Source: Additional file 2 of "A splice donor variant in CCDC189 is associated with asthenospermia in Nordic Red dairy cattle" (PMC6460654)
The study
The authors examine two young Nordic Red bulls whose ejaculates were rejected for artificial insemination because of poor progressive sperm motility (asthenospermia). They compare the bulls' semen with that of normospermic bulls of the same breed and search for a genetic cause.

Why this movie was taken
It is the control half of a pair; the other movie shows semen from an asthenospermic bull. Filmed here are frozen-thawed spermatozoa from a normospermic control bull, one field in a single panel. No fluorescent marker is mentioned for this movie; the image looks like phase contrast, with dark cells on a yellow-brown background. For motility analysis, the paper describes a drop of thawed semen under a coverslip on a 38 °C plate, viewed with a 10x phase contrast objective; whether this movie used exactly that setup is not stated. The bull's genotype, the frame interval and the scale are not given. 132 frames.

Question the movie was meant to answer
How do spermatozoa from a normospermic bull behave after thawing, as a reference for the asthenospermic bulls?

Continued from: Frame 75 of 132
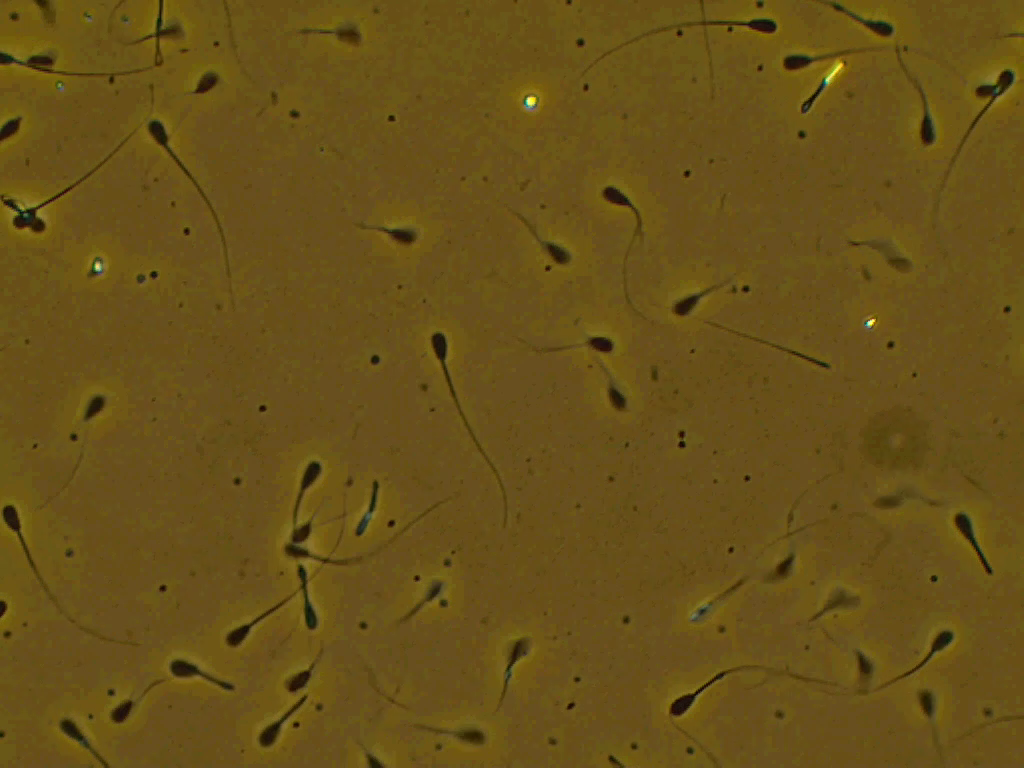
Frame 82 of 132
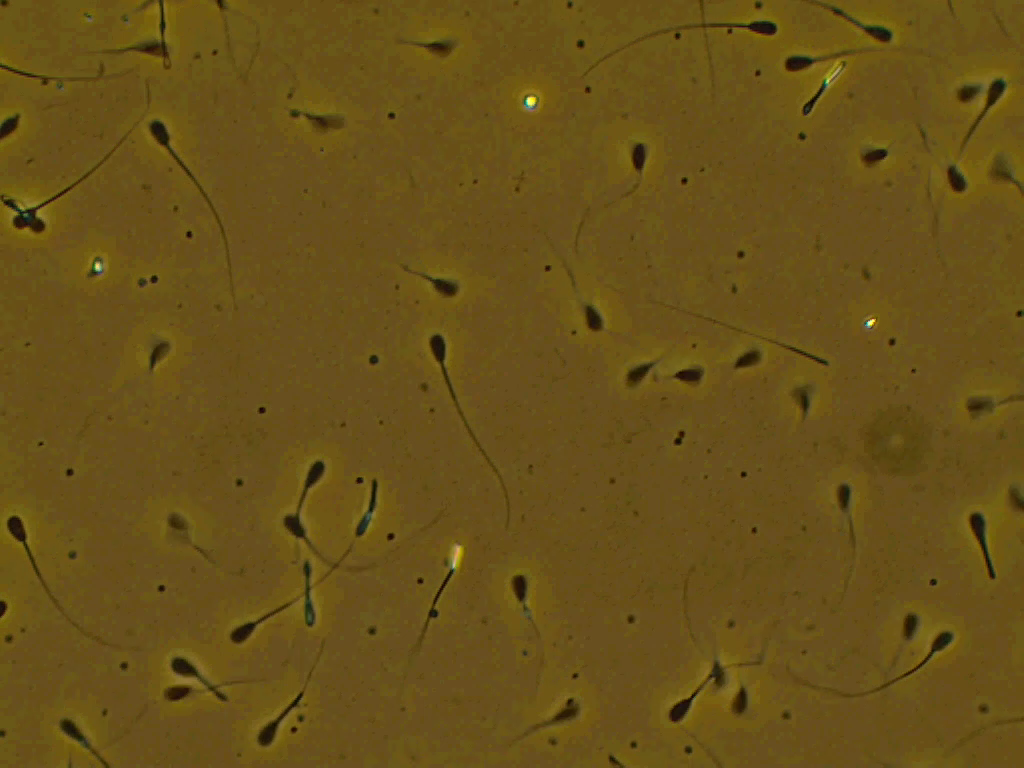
The swimmers are still redirecting their thrust as well as sustaining it. Beside the headless flagellum, one sperm heading down and right has turned through about a right angle by frame 79, then swims right and slightly upward. It bends in the opposite sense to the circling sperm, which argues against a shared current; a change in beat asymmetry, a roll or drag near the glass could each cause it. Just above it, two swimmers meet nearly head-on, overlap at frame 80 and slip past each other by frame 82, so this encounter shows no lasting adhesion either. The headless flagellum stays inert.

The circling sperm also gets free of the crosswise sperm's head after overlapping it around frames 75–77, travelling left for about four head lengths and beginning to curve upward. The crosswise sperm keeps sweeping its tail while its head creeps and wobbles by up to about one head length, so any attachment is loose rather than rigid.

The flashing sperm gains only one to two head lengths and appears bright in both frames 81 and 82, breaking its alternate-frame rhythm. This supports unsteady rolling, although sampling could distort the rhythm; bull sperm filmed elsewhere also roll at irregular intervals (PMC8387022).

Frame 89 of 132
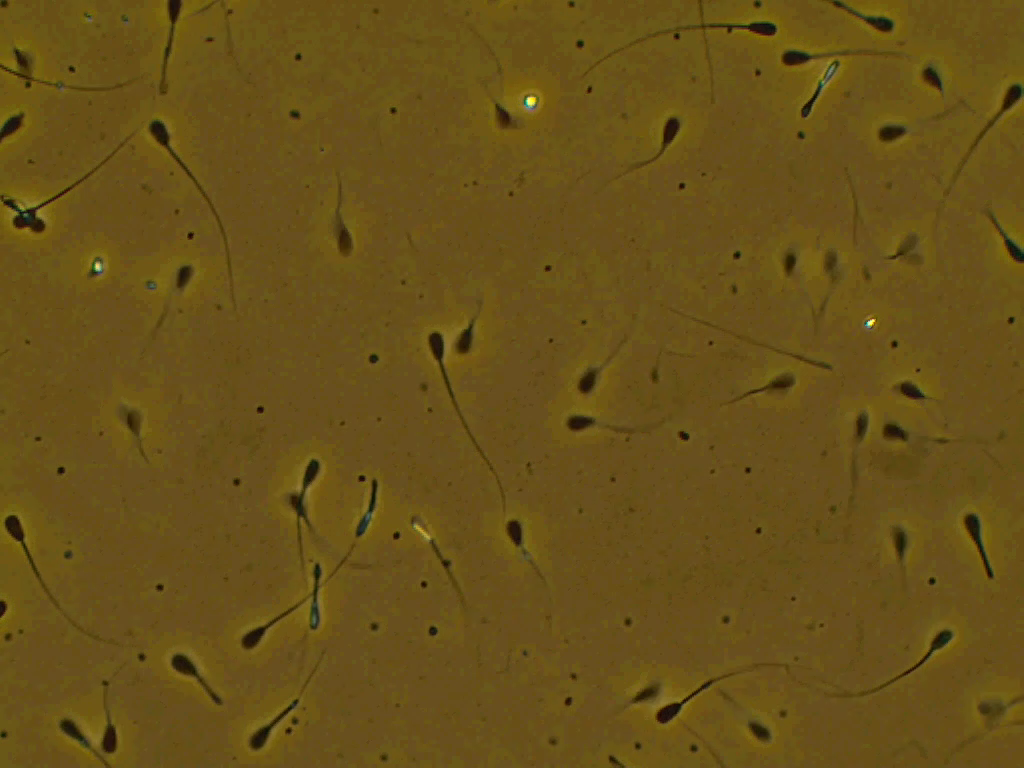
Two swimmers now travel as neighbours, without evident sticking. From below the headless flagellum they cross it one after the other, bring their heads together by frames 87–88, and end side by side after about three to five head lengths. Fluid coupling could align their courses, but so brief a pairing may be coincidence. The flagellum shifts slightly without bending, again passively. The two swimmers that slipped past each other by frame 82 are now widely separated, confirming their release.

Above that pair, a third sperm bends its tail into a deep hook at frames 83, 86 and 88; its head swings from downward to right and upward between 87 and 88. This repeated, strongly asymmetric beat resembles hyperactivation, which freezing and thawing can trigger early in bull sperm (PMC11340796), but shape alone cannot establish it.

The flashing sperm's axis swings from up-right to up-left with only one to two head lengths of progress, consistent with wobble. The crosswise sperm still sweeps its tail and creeps by nearly one head length along its still neighbour. To the left, the circling sperm curves upward, repeating its earlier path.

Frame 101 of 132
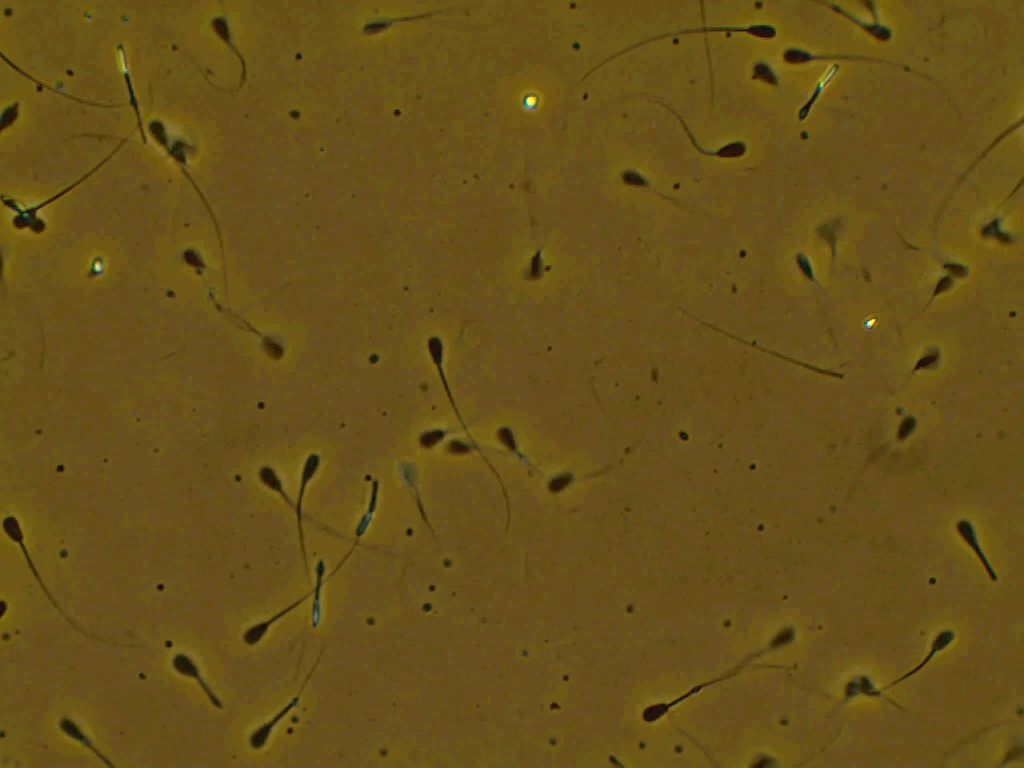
The swimmers crowd into temporary clusters without losing propulsion. Several converge around the headless flagellum's thicker end by frames 93–95, then fan out by frame 101. One runs alongside it and beyond, covering about five head lengths, while the flagellum drifts slightly without bending, again like an inert body. At lower right, another swimmer follows the tail of a slowly creeping, weakly beating sperm for a similar distance. New gatherings around the central still sperm's tail, and between two heads at lower right, remain unresolved, so adhesion cannot yet be judged there.

Above the headless flagellum, what is probably the earlier hooking sperm shows deep tail curves again at frames 95, 97 and 100, with little net travel. Repetition strengthens the resemblance to hyperactivation, but an abnormal or damaged flagellum could do the same.

At upper left, the circling sperm rounds the far side of its second circuit, about six head lengths in these frames, and a short-tailed still sperm tilts and turns narrow and bright after swimmers pass, supporting passive rotation. The flashing sperm keeps rolling, gaining about two head lengths; the crosswise sperm creeps a little over one, its head swinging clear of its still neighbour.

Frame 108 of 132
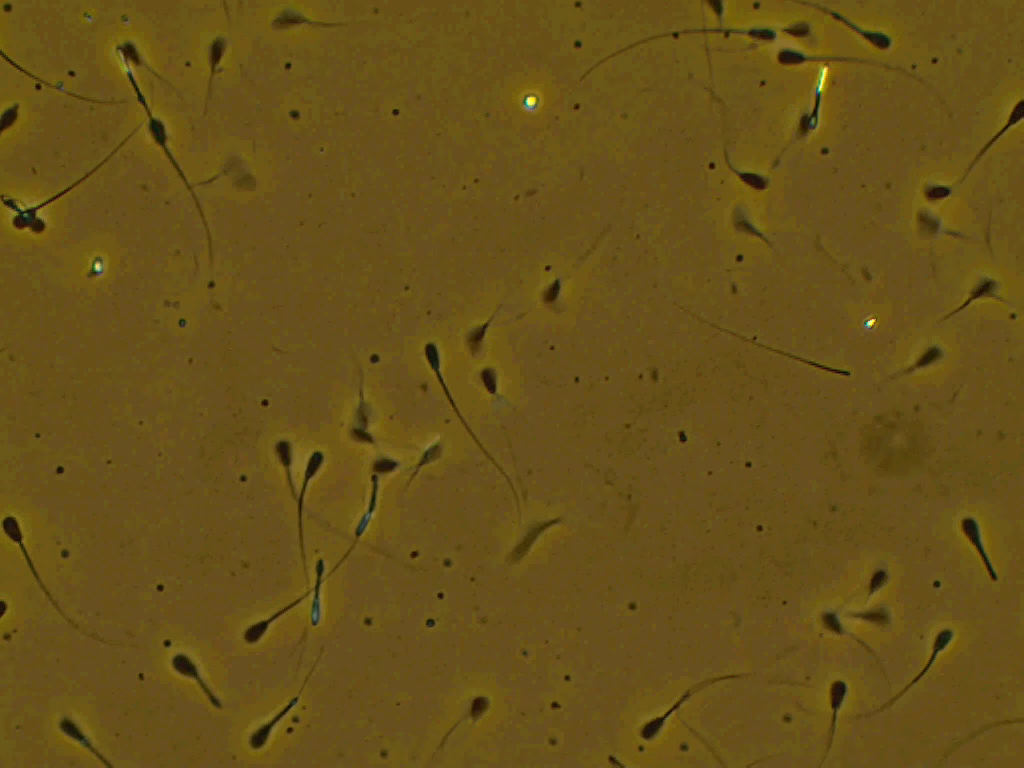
The gatherings left open in the last note loosen, again without lasting adhesion among the swimmers. Around the central still sperm's tail, one swimmer heads up for about two head lengths and a pair moves left for two to three; the pair stays close together and is joined by the circling sperm coming round again, so that new group is unresolved. At lower right, the crowded heads fan out without yet getting far. Elsewhere, two sperm travel in file beside the headless flagellum, each gaining about three head lengths, so propulsion has not declined.

Also at lower right, the weakly beating sperm swings its tail between nearly straight and strongly curved while its head shifts only about half a head length. Over the movie so far its head has crept about four head lengths, so it is restrained, perhaps by drag on the glass, rather than fixed.

The flashing sperm rolls on, gaining about one head length. At upper right, a short-tailed sperm turns and brightens as a swimmer arrives, probably another passive rotation.

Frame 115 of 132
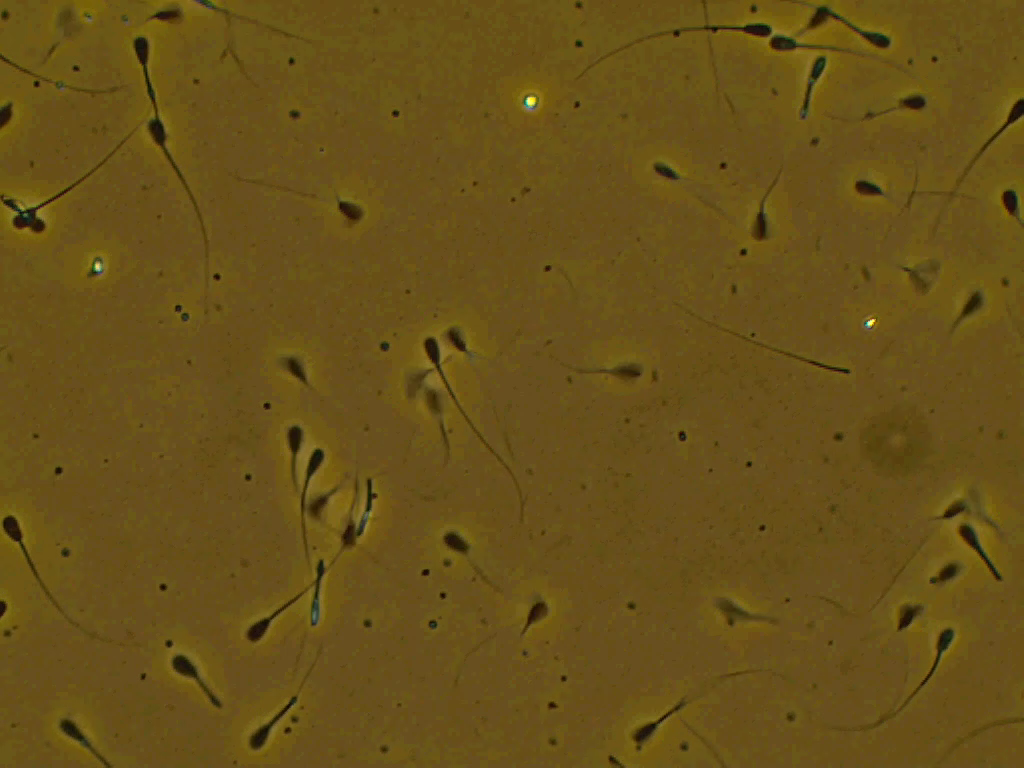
The swimmers' flagella keep generating enough thrust to free them from crowded contacts, and the group left open in the last note loosens. One sperm leaves it up and left, gaining about three head lengths, while two others slide down past the rod-like cell. That cell tilts and brightens as they pass but shows no beat of its own, strengthening the inert reading. Beside the central still sperm's head, two swimmers meet, overlap and slip past each other, one crossing that head without sticking. The lower-right cluster has also spread, one cell travelling left by about three to four head lengths.

The bright short-tailed sperm at upper left and upper right return to darker profiles as nearby swimmers move off, again fitting passive rotation. Between the still heads at upper right, another swimmer emerges and covers about five head lengths; those heads shift only slightly.

The flashing sperm brightens at frames 109 and 114 and gains about two head lengths, so its rolling stays irregular. The headless flagellum remains inert.

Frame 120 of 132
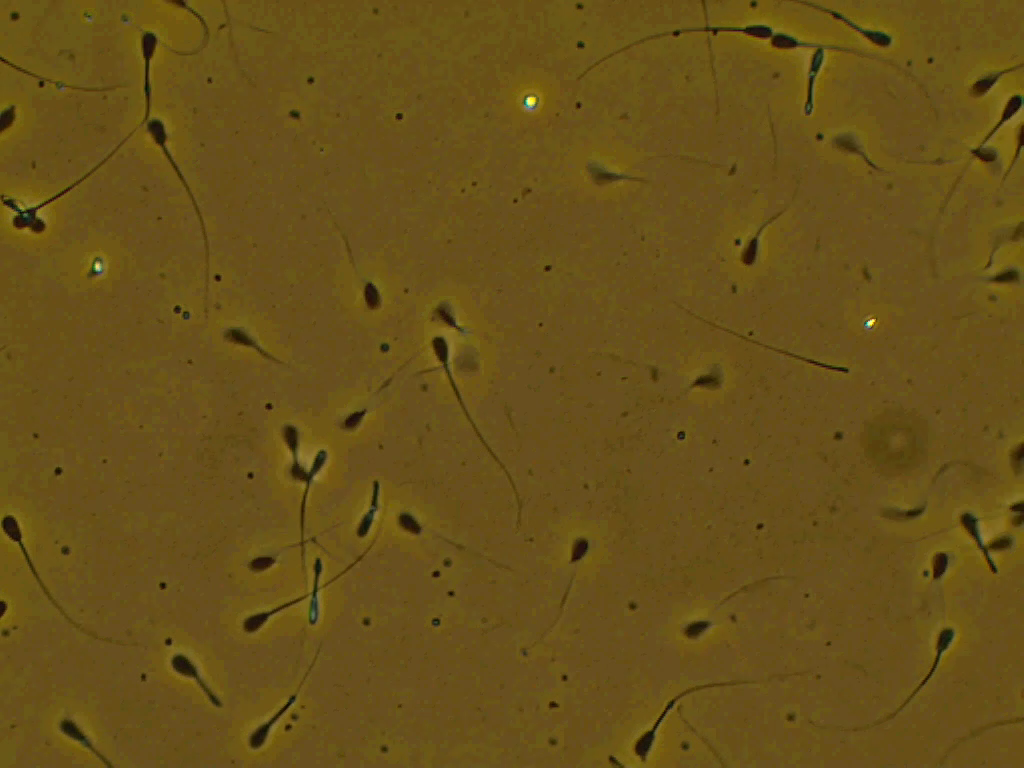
The swimmers keep freeing themselves from contacts by their own thrust. The two that slid past the rod-like cell have parted: one, the circling sperm on its third circuit, travels left about three head lengths, while the other lingers on a still sperm's tail, turns back and lies against the crossed group's heads. At the central still sperm, one swimmer leaves down and left by about three head lengths. A second, probably the flashing sperm, crosses to the other side, bright at frames 116 and 119, gaining about two; its active rolling persists, but its release is not yet shown.

After the passers-by leave, the rod-like cell shows a broad dark head on a short, stiff tail, so it is probably an immotile short-tailed sperm previously seen edge-on.

The crosswise sperm and the creeping one at lower right still bend their tails with little head travel: beating axonemes, restrained progress. Above the central group, a swimmer swings from rightward to downward, covering about three head lengths. The headless flagellum remains inert.

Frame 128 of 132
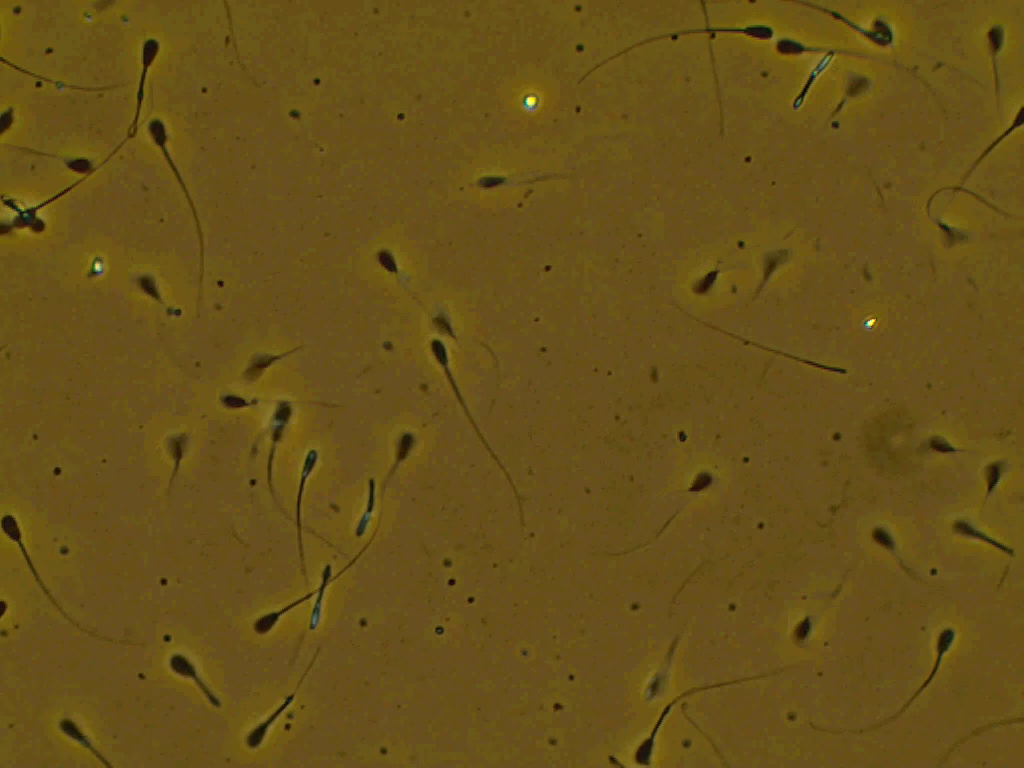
The swimmers keep propelling themselves, and several now hold curved courses. The sperm that swung from rightward to downward above the crossed group goes on turning until it heads left, covering about five head lengths, so this turn was sustained rather than transient. Below-left of that group, the circling sperm curves from leftward to upward over a similar distance, close to where it made the same turn on its earlier circuits. Both turn clockwise in this view, as a persistently asymmetric or chiral beat near glass could produce. A third, crossing the headless flagellum, turns the opposite way, which argues against one shared current. In mouse sperm that do not roll, which face of the flat head is up sets the direction of circling (PMC4354980), so both directions can occur in one sample.

Another swimmer reaches the crossed group's heads around frame 124 and emerges beyond them by frame 128, without sticking. The overlap already there remains unresolved.

The probable flashing sperm rolls between bright, narrow and faint, broad profiles but gains only one to two head lengths beside the central still head, so its release is still unproven. The rod-like cell turns edge-on again after a close passage, probably passively; the headless flagellum remains inert.

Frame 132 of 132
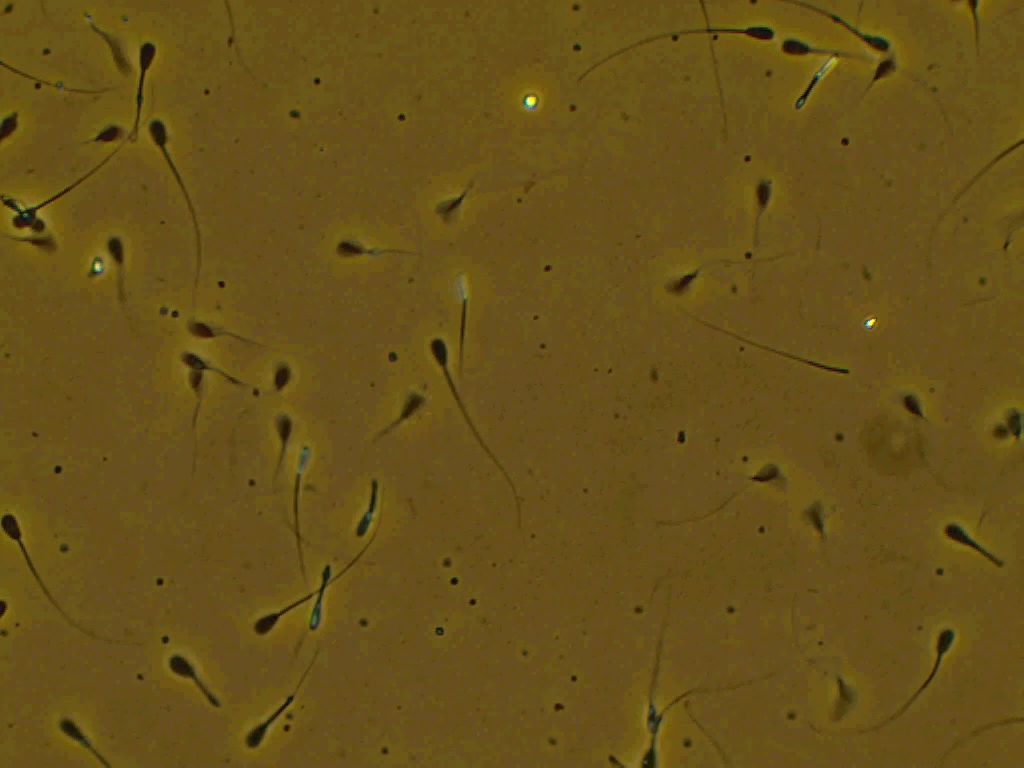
The swimmers are still turning dynein-driven bending into travel at the end, and two open contacts largely resolve. The two overlapping heads at the crossed group separate by about two head lengths. The probable flashing sperm moves its head well clear of the central still head, although its tail still lies alongside. It appears narrow and bright at frames 130 and 132 and broad and faint between, so it keeps rolling, yet gains only one to two head lengths.

Just above the crossed group, two swimmers head up and left for two to three head lengths. One meets a third ascending sperm, the circling cell near the end of nearly three full circuits, and a swimmer reaches the creeping sperm at lower right; both encounters end unresolved. The headless flagellum drifts slightly without bending.

As a reference, this thawed sample shows sustained progression in many sperm, alongside circling, weakly progressive, restrained and immotile cells, without evident lasting agglutination among swimmers. Travel per frame shows no decline across the movie, but without a frame interval or scale, no true speed follows, and one field cannot fix the motile percentage of the ejaculate.

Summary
Swimming bull sperm turn dynein-driven flagellar bending into head-first travel. Frame 1 shows scattered cells, many with grossly intact tails. By frame 14, many swim in different directions while still cells barely shift, so flow cannot explain their travel. Moving cells typically cover between two and three head lengths in six frames, and the fastest about four, with no decline from start to end. They zigzag, and many curve, some clockwise in this view and some the other way. One sperm left of centre swims nearly three clockwise circles about eight head lengths wide (frames 1–132); a slower one above a headless flagellum turns the same way about 1.7 times. Neither head shows a regular flash, whereas a repeatedly flashing head, probably rolling or rocking, advances slowly without closing a circle (frames 62–132). Swimmers overlap, then usually part under their own thrust, as at frames 75–82 and 93–108. The central sperm, which later lies crosswise over the crossed group, and one at lower right beat but only creep. Immotile sperm, including short-tailed ones, and the headless flagellum move mainly when neighbours or fluid disturb them.

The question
After thawing, this control sample keeps many actively progressive sperm throughout the movie, mixed with circling, weakly progressive, restrained and immotile cells. At any moment, roughly half to two thirds of the detected heads are displaced over six frames; in the companion asthenospermic movie the same measure gives about 2–3%, with most tails sharply bent or coiled and at least one cell visibly beating with little travel. Contacts release without evident lasting agglutination among swimmers, although a few final encounters stay open. The movie therefore answers the question clearly as a qualitative reference, but only partly as a quantitative one: without a frame interval or scale, true speed and beat frequency cannot be given, and one field cannot represent the ejaculate.

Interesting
1. Two sperm circle persistently, the faster nearly three times, without regular head flashes. In bull sperm elsewhere, a small minority beat asymmetrically in one plane and circle without rolling, while rolling lets an asymmetric beat carry a cell forward (PMC8387022); in mouse sperm, head orientation sets the sense of circling (PMC4354980). I am sure of the paths and fairly confident of the cause. High-speed imaging of the head and flagellum together would test whether these cells fail to roll.

2. Some axonemes beat strongly with little progress: the central, later crosswise sperm (20–132) and the lower-right sperm, which creeps over four head lengths in the whole movie. Surface drag or an inefficient waveform could explain this. Their activity is clear, the cause uncertain. Tracking in deep and shallow chambers, with non-stick coating, would distinguish them.

3. Several immotile sperm have short, thick tails, some ending in a knob (frames 1, 34, 75), perhaps folded at the distal midpiece or coiled by osmotic or cold stress. At upper right, deep tail hooks recur with little net travel (62–67, 83–100, perhaps one cell). This could be early hyperactivation, which cryopreservation can trigger in cattle (PMC11340796), or flagellar damage. Confidence in both causes is low. High-magnification imaging before and after freezing, and calcium imaging with waveform analysis, would test them.

